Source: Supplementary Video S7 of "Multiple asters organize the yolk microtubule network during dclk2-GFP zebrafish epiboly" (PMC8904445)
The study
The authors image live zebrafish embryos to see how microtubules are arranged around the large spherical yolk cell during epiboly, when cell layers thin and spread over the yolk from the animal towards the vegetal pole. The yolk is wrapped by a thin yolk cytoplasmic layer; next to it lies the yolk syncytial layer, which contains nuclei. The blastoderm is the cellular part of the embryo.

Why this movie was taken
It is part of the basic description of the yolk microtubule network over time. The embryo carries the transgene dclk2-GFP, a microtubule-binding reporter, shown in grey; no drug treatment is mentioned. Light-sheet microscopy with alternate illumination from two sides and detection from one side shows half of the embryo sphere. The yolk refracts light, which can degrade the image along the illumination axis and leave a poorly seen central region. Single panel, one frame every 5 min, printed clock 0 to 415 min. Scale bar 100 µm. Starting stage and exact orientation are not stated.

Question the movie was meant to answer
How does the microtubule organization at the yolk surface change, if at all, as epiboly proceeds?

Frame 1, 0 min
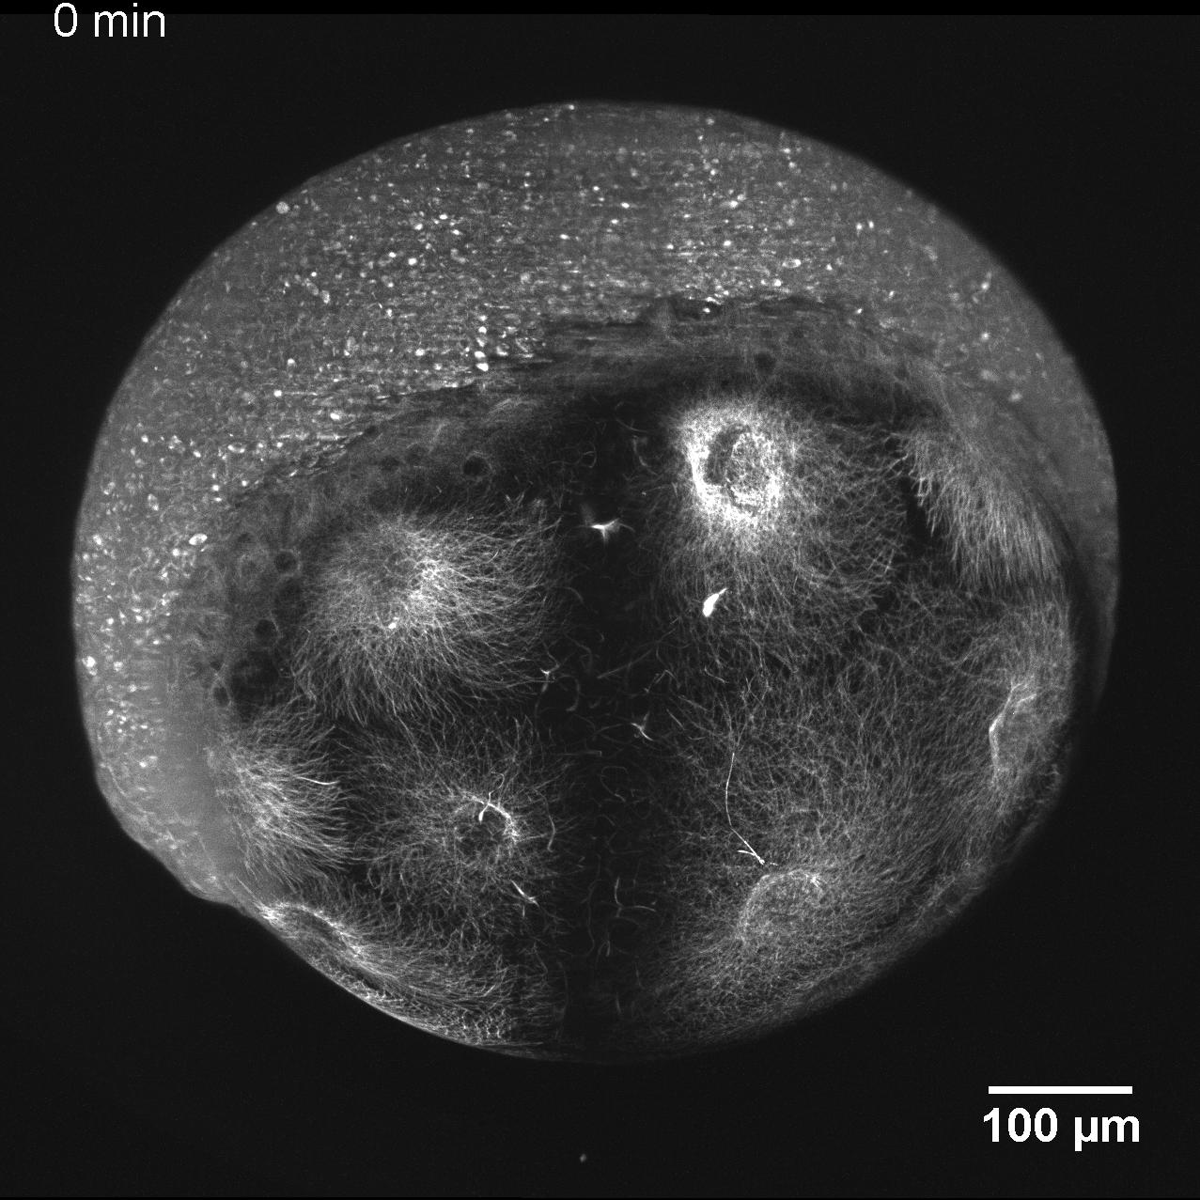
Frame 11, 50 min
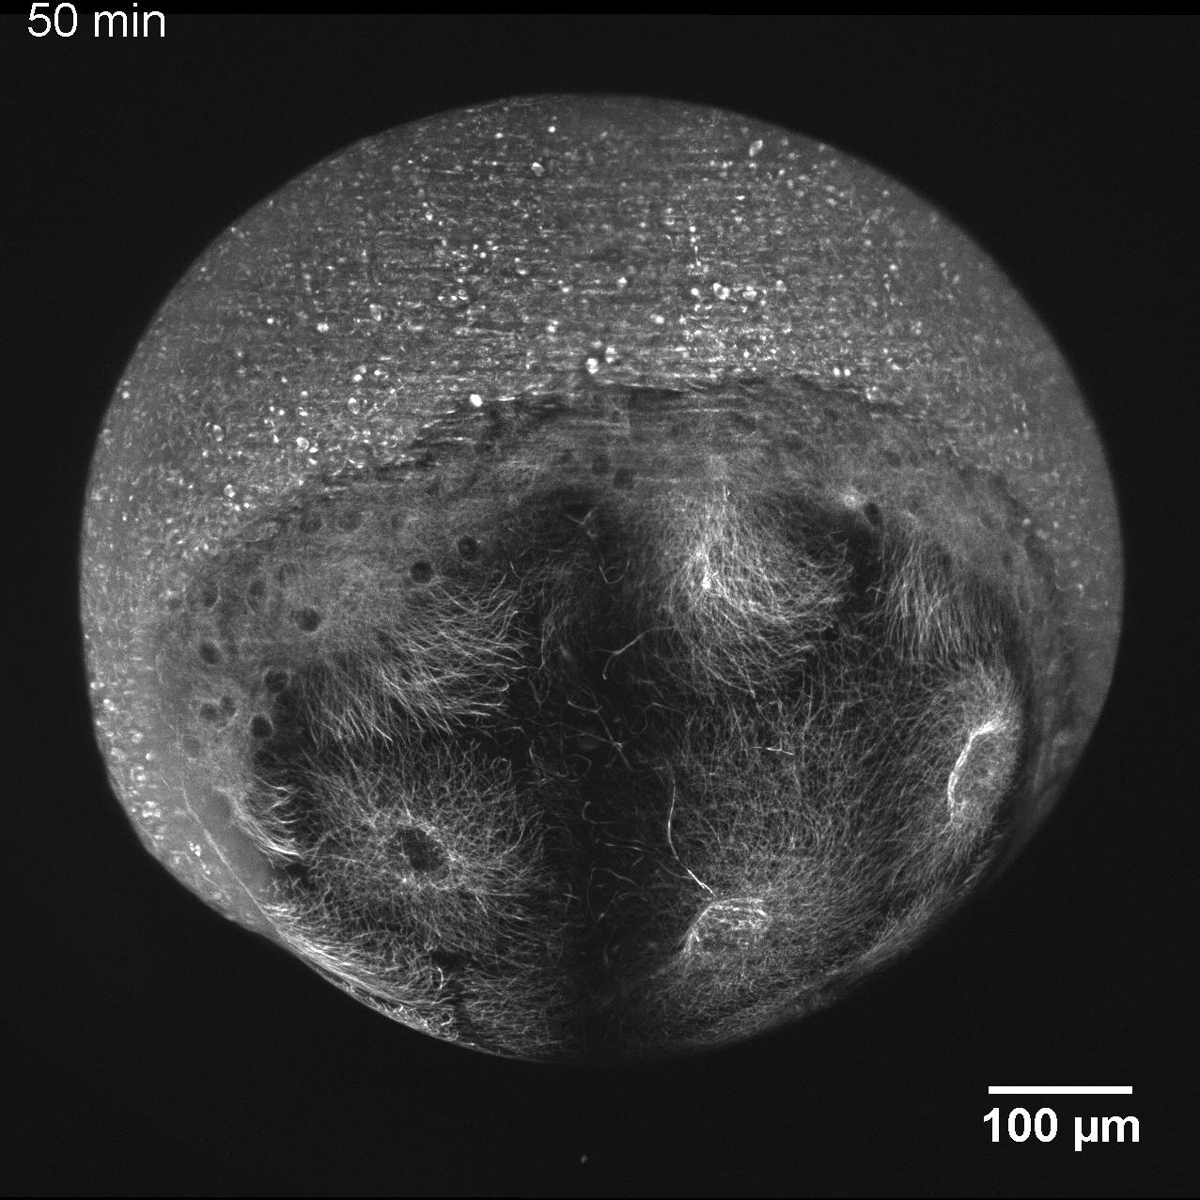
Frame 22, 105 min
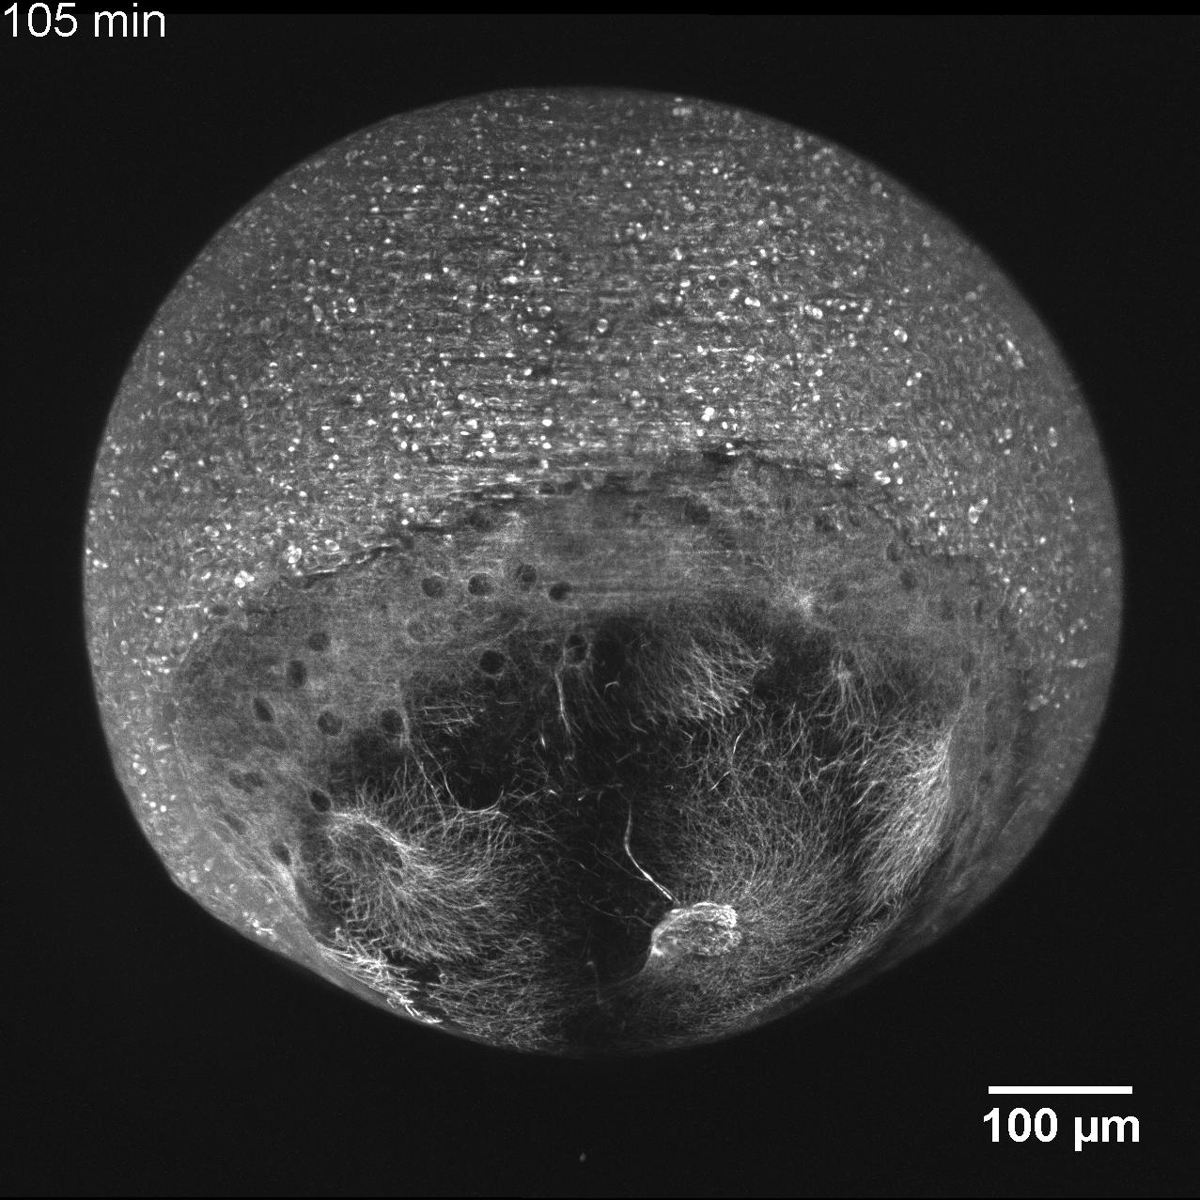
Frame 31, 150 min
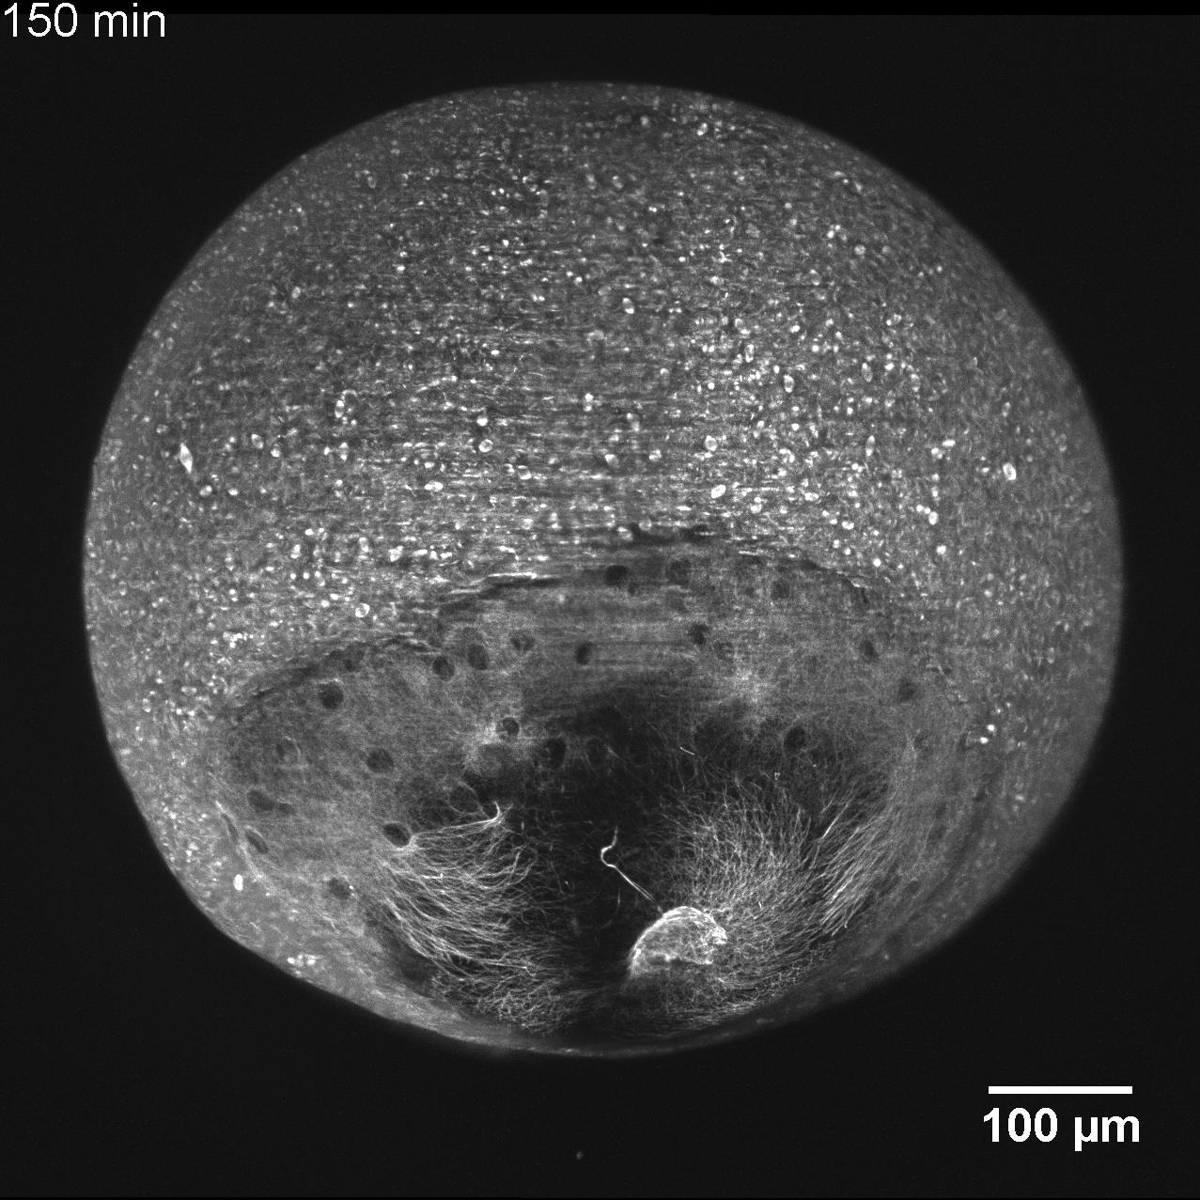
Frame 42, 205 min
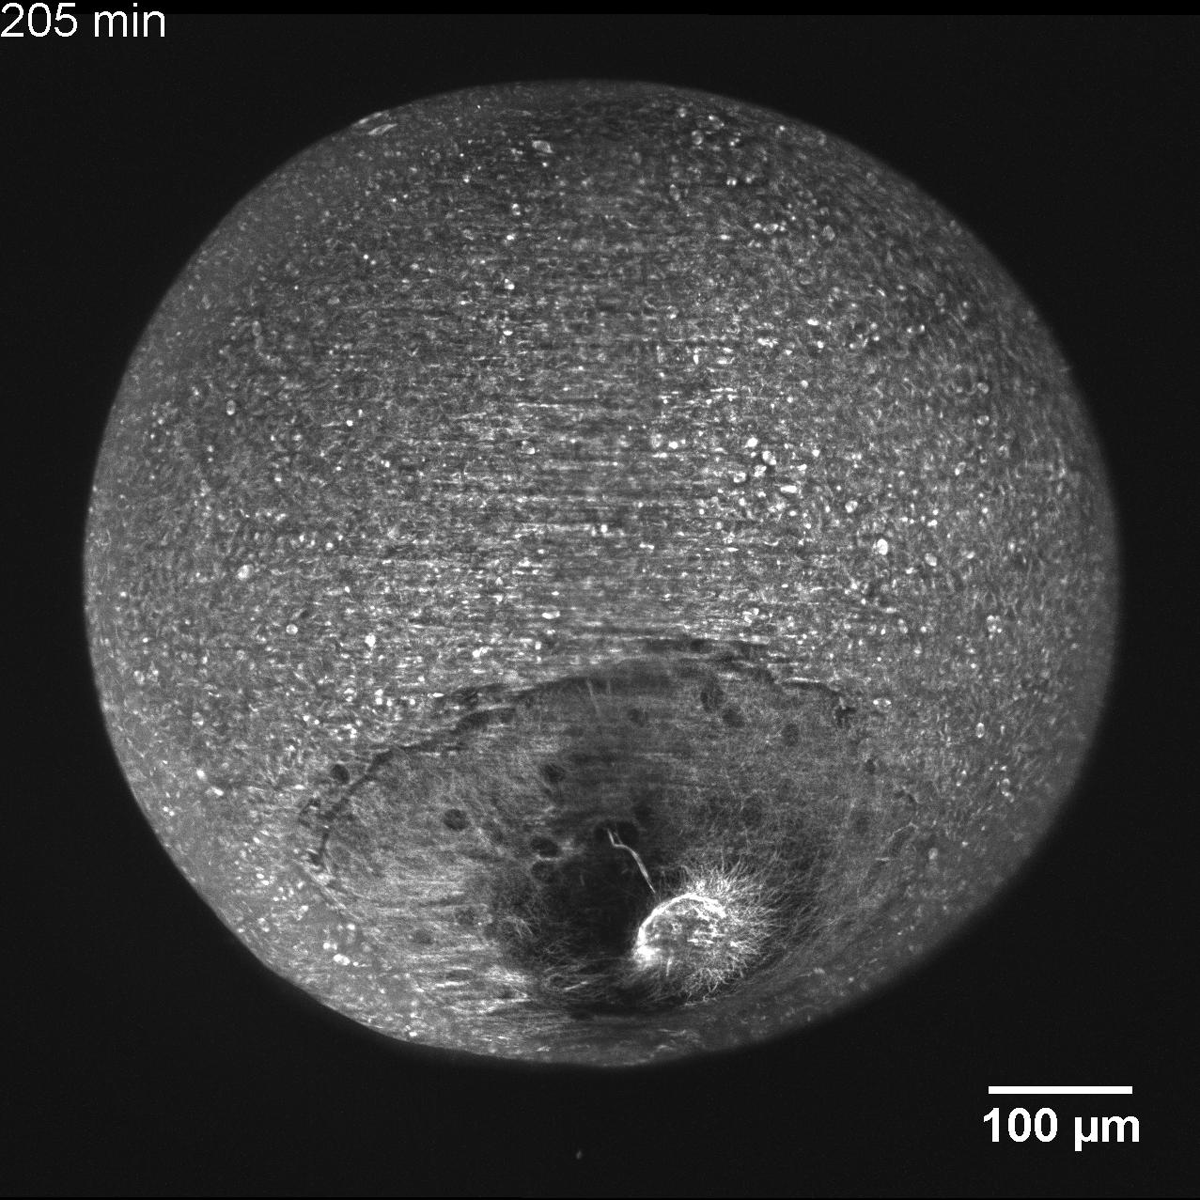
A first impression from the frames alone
Asters break up one after another as the YSL reaches them, each passing through a one-sided fan or comb. Seen: the asters nearest the YSL lose symmetry by 35-50 min, the side hollow aster opens at 105-115 min and its comb is nearly gone by 205 min, and the vegetal aster loses its radial layout by 245 min. The margin keeps advancing throughout. Inference: a local YSL signal, cytoplasmic influx or mechanical shear may convert asters, so the layout is set by distance to the YSL rather than by a global clock. A transient comb caught in a still image could pass for a parallel array.

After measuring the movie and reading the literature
Yolk asters collapse as the nuclear layer arrives
In a microtubule-reporter zebrafish embryo, star-shaped microtubule arrays on the yolk lose their radial order on the side facing the advancing nucleus-bearing layer only once it is close, which the source paper already reports and illustrates.

The dclk2-GFP yolk carries large microtubule asters ahead of the advancing yolk syncytial layer (YSL). The first reader proposed that they break up in turn as the YSL reaches them, each through a one-sided fan, and that local arrival rather than a clock sets the time.

What cannot be tested comes first. Nothing here delays the YSL on one side, so distance cannot be separated from latitude or aster age, and the cause is untested. The word 'each' also fails: only one of five asters (the hollow left one) shows the full passage from radial star to comb. Three others become fans but begin asymmetric, close to the YSL or at the limb. The vegetal one is lopsided from the start and ends under light streaks.

What is seen is a timing that follows distance. I scored fibre radiality on the side facing the YSL. It exceeded 0.2 in 15 of 20 aster-times more than 60 um from the YSL edge and in 1 of 17 closer ones, a cut chosen after the fact. Its rank correlation with distance is 0.76 after allowing for time, and with time only -0.30 after allowing for distance. The upper asters had lost it by 25 min, the hollow one by 100 min, the vegetal one by 230 min. For the hollow aster the frames show the ring opening at 100-105 min and a comb by 115 min.

Two measurements go against a neat story. The facing quarter was less radial than the opposite one in 11 of 11 post-loss frames, but was the lowest of four quarters in only 5, so loss is not confined to that side. Without the vegetal aster, the whole-aster score follows time as much as distance.

Other movies agree in part. The S3 aster scored becomes a fan. In S6 one of three asters shows clear one-sided loss; the other two are weak or transient. S6 bundles align before nuclei are obvious, so remodelling may precede contact. Asters persist in nocodazole-treated S2, but the drug confounds this.

All of this is essentially in the paper, which states that rings are sequentially reabsorbed, triggered by YSL and blastoderm proximity. Figure 3K,L shows the change, and Supplementary Figure S6A appears to show this very hollow aster. Only a one-embryo distance score is added. The asters are absent from wild type, limiting wider interest.

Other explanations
1. One global clock: unlikely (5%); for: the without-E whole-annulus score also falls with time; against: 4-5 asters at the same minute differ by distance (0.4-0.9). 2. Latitude or age programme that runs animal to vegetal alongside the YSL: possible (10-15%), not separable in these movies. S2 asters persist where epiboly of YSL nuclei is reported halted, but nocodazole also changes microtubules and those asters are described as drug-resistant, so this is weak. 3. Covering: YSL overlies the near side in projection and lowers its score. Likely contributes; cannot alone explain C's ring opening and recombing or the S6 confocal core stretching. 4. Optics: dark midline, limb and streaks explain low side scores and E's end, not C's loss. 5. Drift: real, does not give one-sided loss.

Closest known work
PMC8904445 (source, opened): same movie, same aster, same sequence and stated trigger. Left as new: only a distance-against-time score in one embryo, which agrees with it. PMC12132318 (opened, keyword passages): bundled yolk microtubules in dchs mutants; no aster loss in those passages. PMC12912265 (opened, keyword passages): Camsap2a in yolk epiboly; no yolk asters in those passages. PMC3798184 and PMC10284390: search abstracts only; ethanol and yolk microtubules, and oocyte asters.

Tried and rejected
'Only the facing side is lost': rejected as a general claim by the four-quarter control. 'Far side stays radial for tens of minutes': narrowed, as it holds for B and D but not for C's score or late A. S6 global anisotropy alone: the top aster is 0.62 at 0 min because its domain is cropped; S6 intensity ratios were dropped because the whole field dims at 40-80 min. S3 scores at 535-565 min came from a centre placed off the core and are unreliable. The 60 um split was chosen after seeing the data. Leftward motion of C and E over frames 1-16 is whole-field drift, not migration. Literature searches found no separate report.

